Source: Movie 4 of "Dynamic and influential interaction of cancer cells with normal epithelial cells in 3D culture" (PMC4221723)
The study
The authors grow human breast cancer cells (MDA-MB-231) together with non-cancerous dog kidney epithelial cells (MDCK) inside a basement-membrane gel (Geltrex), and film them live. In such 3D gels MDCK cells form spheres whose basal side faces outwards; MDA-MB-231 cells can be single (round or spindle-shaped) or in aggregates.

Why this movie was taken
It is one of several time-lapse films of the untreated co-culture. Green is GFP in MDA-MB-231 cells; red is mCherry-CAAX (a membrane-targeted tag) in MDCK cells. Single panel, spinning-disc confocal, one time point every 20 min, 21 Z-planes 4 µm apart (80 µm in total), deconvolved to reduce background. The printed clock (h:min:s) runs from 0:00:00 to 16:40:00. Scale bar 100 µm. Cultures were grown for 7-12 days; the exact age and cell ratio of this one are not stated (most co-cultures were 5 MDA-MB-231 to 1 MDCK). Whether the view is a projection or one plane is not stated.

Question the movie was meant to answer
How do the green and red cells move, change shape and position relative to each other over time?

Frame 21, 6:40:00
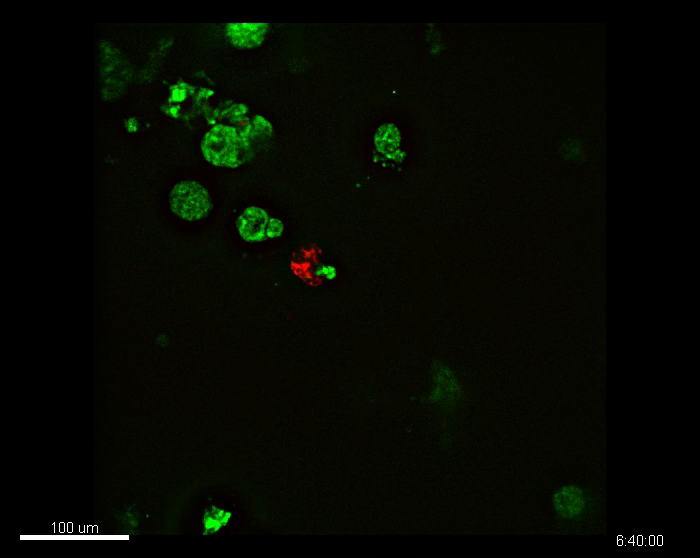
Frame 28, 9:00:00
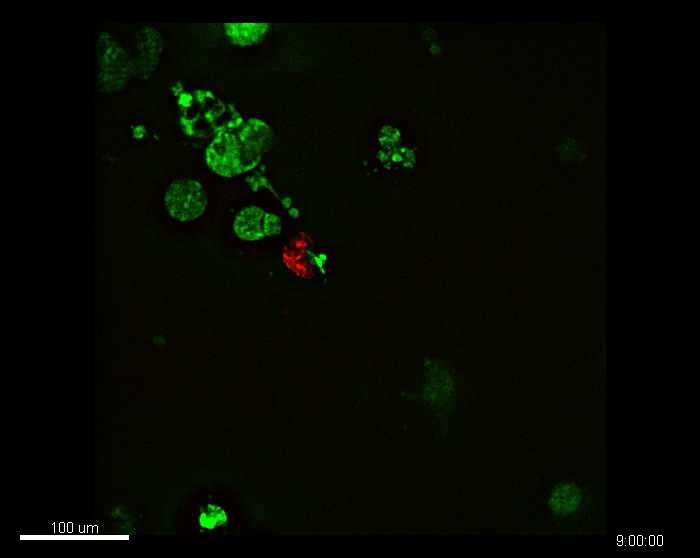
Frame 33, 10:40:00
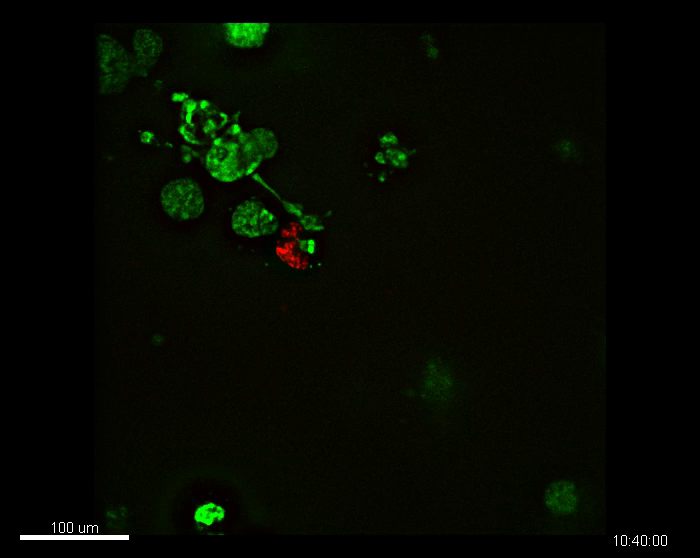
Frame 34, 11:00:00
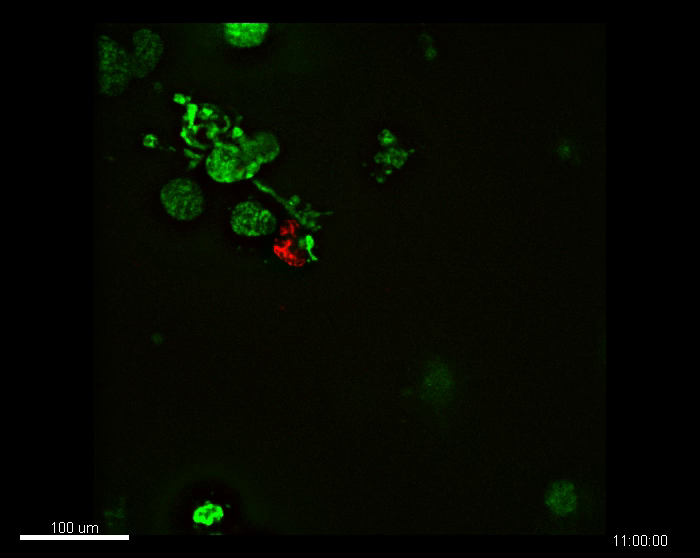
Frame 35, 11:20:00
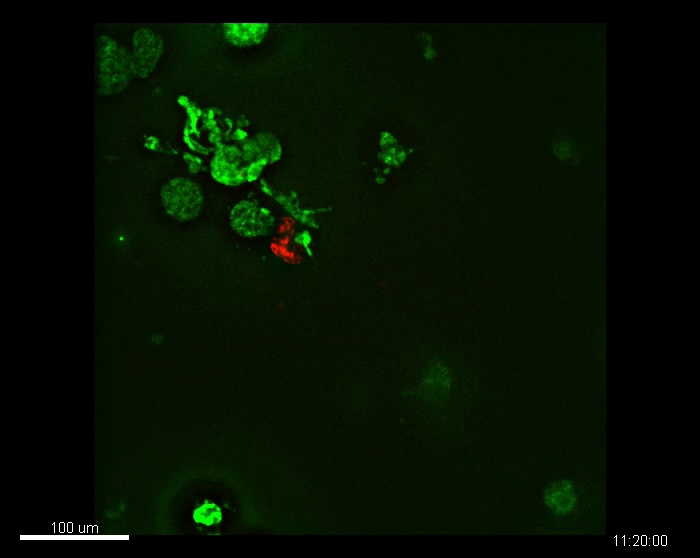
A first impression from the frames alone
The cancer assembly reverses and the MDCK cluster starts moving before the emigrant cell touches the epithelium. Seen: the sphere first moves away from the MDCK cluster. From about 7:20-8:00, as the emigrant's process extends, the sphere turns toward the cluster and the cluster shifts toward the tip. The tip only reaches the MDCK edge at about 9:20. The two-body pair beside the path and a nearby solitary round body mainly follow shared drift. Established: contractile cells can deform matrix well beyond their own outline. Inference: tension focused along the protrusion's axis through the gel, or MDCK motility responding to it, would give movement before contact that skips bystanders close to the path. Bulk gel flow fits poorly. Mechanical coupling between a cancer process and a separate epithelial cluster is not mentioned in the background.

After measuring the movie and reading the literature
Cancer cells may drag a neighbour before touching
In one film, a cluster of normal cells began sliding toward a cancer cell's arm about two hours before the arm visibly touched it, while the cancer sphere moved the opposite way and two of eight debris specks in the gel moved with the cluster, as if the gel were being pulled together.

The tests that would decide the cause were not possible here: no Z-stacks, beads, cutting, inhibitors or MDCK-only film. What follows is one event.

The first reader's observation holds. The large cancer sphere drifted about 17 µm away from the MDCK cluster, then reversed at 6:40, just before a process became visible at 7:00, and advanced at about 4 µm/h. The MDCK cluster, almost still along this axis until then, began moving the other way at about 7:30 and had covered 7-8 µm by 9:00, with the tip still 14 µm short. Visible contact came at 9:20. Earlier windows of the same length never exceeded 2.3 µm. The shift is mostly translation, and no dim bridge was found.

Small fluorescent specks offer a partial test of whether the gel moves. Of eight tracked, two clearly moved the cluster's way before contact: g1, beside the cluster, by nearly the same amount, and f3, about 97 µm away with no visible cell on it, by about 4 µm and eventually about 70 µm, mostly after contact. The others moved 2.7 µm or less, including f1, which lies nearer than f3; three of them served as drift references. The simplest reading is that the cancer assembly pulls the gel and the cluster rides with it, but towing by the cancer cell on the cluster's flank remains possible: that cell moved more than the cluster did.

The reader's idea of tension focused along the process is not supported. The pair lies close to the sphere-cluster line and stays still, while f3 lies further off and moves. Different depths in a probable projection could explain this. Nor can the process be separated from the whole assembly as the force source. Stepwise correlations were not used, because a distant reference correlated as well.

Movie 5 is a weaker parallel: its MDCK sphere and two specks beyond it shift toward the cancer stream before contact, without drift correction. Movies 6 and 11 are not tests.

The source paper says the two cell types attract each other 'from a distance' in Movies 4 and 5, but places the joint retraction of Movie 4 after contact and raises chemoattraction. The nearest known result is MDA-MB-231 spheroids dragging matrix landmarks near their protrusions; tumour aggregates pulling each other in after contact, protrusions induced by normal-cell medium and remote attraction of muscle cells are related. What is left as new is a normal epithelial cluster moving with nearby specks before contact: a new case of a known kind.

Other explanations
1. The cancer cell attached to the MDCK cluster from frame 1 tows it (about 0.2). For: it moves more than the cluster (-11.8 against -7.9 µm by frame 28); in Movie 11 an MDCK sphere with attached cancer cells travels far, judged by eye; most specks hardly move. Against: does not explain the simultaneous sphere reversal or f3.
2. MDCK cells migrate toward the cancer cells, by chemotaxis or mechanosensing (about 0.1 alone). For: near edge leads, slight lengthening. Against: g1 and f3 move too.
3. A process below detection already touches (about 0.07). Against: corridor at or below background in frames 22-28, but depth and detection limit are unknown.
4. Stage drift or bulk gel flow (about 0.03). Against: opposite motions, static pair and distant references. Wider contraction of the gel toward the assembly is a version of the main explanation and is not excluded.

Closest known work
Nearest opened: PMC13768457 (passages read). MDA-MB-231 spheroids pull matrix landmarks inward at about 3 µm/h, detectable beyond 500 µm, earlier where protrusions appear. Same: cancer-cell traction read from matrix granules and tied to protrusions. New here: a separate normal epithelial cluster shifts with nearby specks before contact, in one event plus a weaker second film.
PMC4366230 (opened): tumour aggregates in Matrigel extend probe cells that meet, form cables and contract, pulling a smaller aggregate. Differs: pull follows contact, both partners tumour.
PMC4741718 (opened): medium of normal mammary cells induces long protrusions and contractility in MDA-MB-231. Differs: no movement of the normal cells in the passages read.
PMC9424768 (opened): muscle cells on Matrigel-collagen attract one another remotely by traction. Differs: active migration, one cell type; it cites fibroblasts attracting macrophages (not opened).
PMC6590889, PMC7192581: search summaries only.

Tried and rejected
Stage drift (removed; leave-one-out stable). Dim bridge (three thresholds and corridor profile). Pure shape change (both edges move). Tracking error: the first tracker gave unreliable late paths and one speck, g4, was never valid, so tracks were redone with a signal cut-off and inspected; g4 discarded. Step correlation dropped because a distant reference also correlates. Focusing along the axis dropped after comparing the pair with f3. The background flashes at frames 35 and 39 come after the events used.

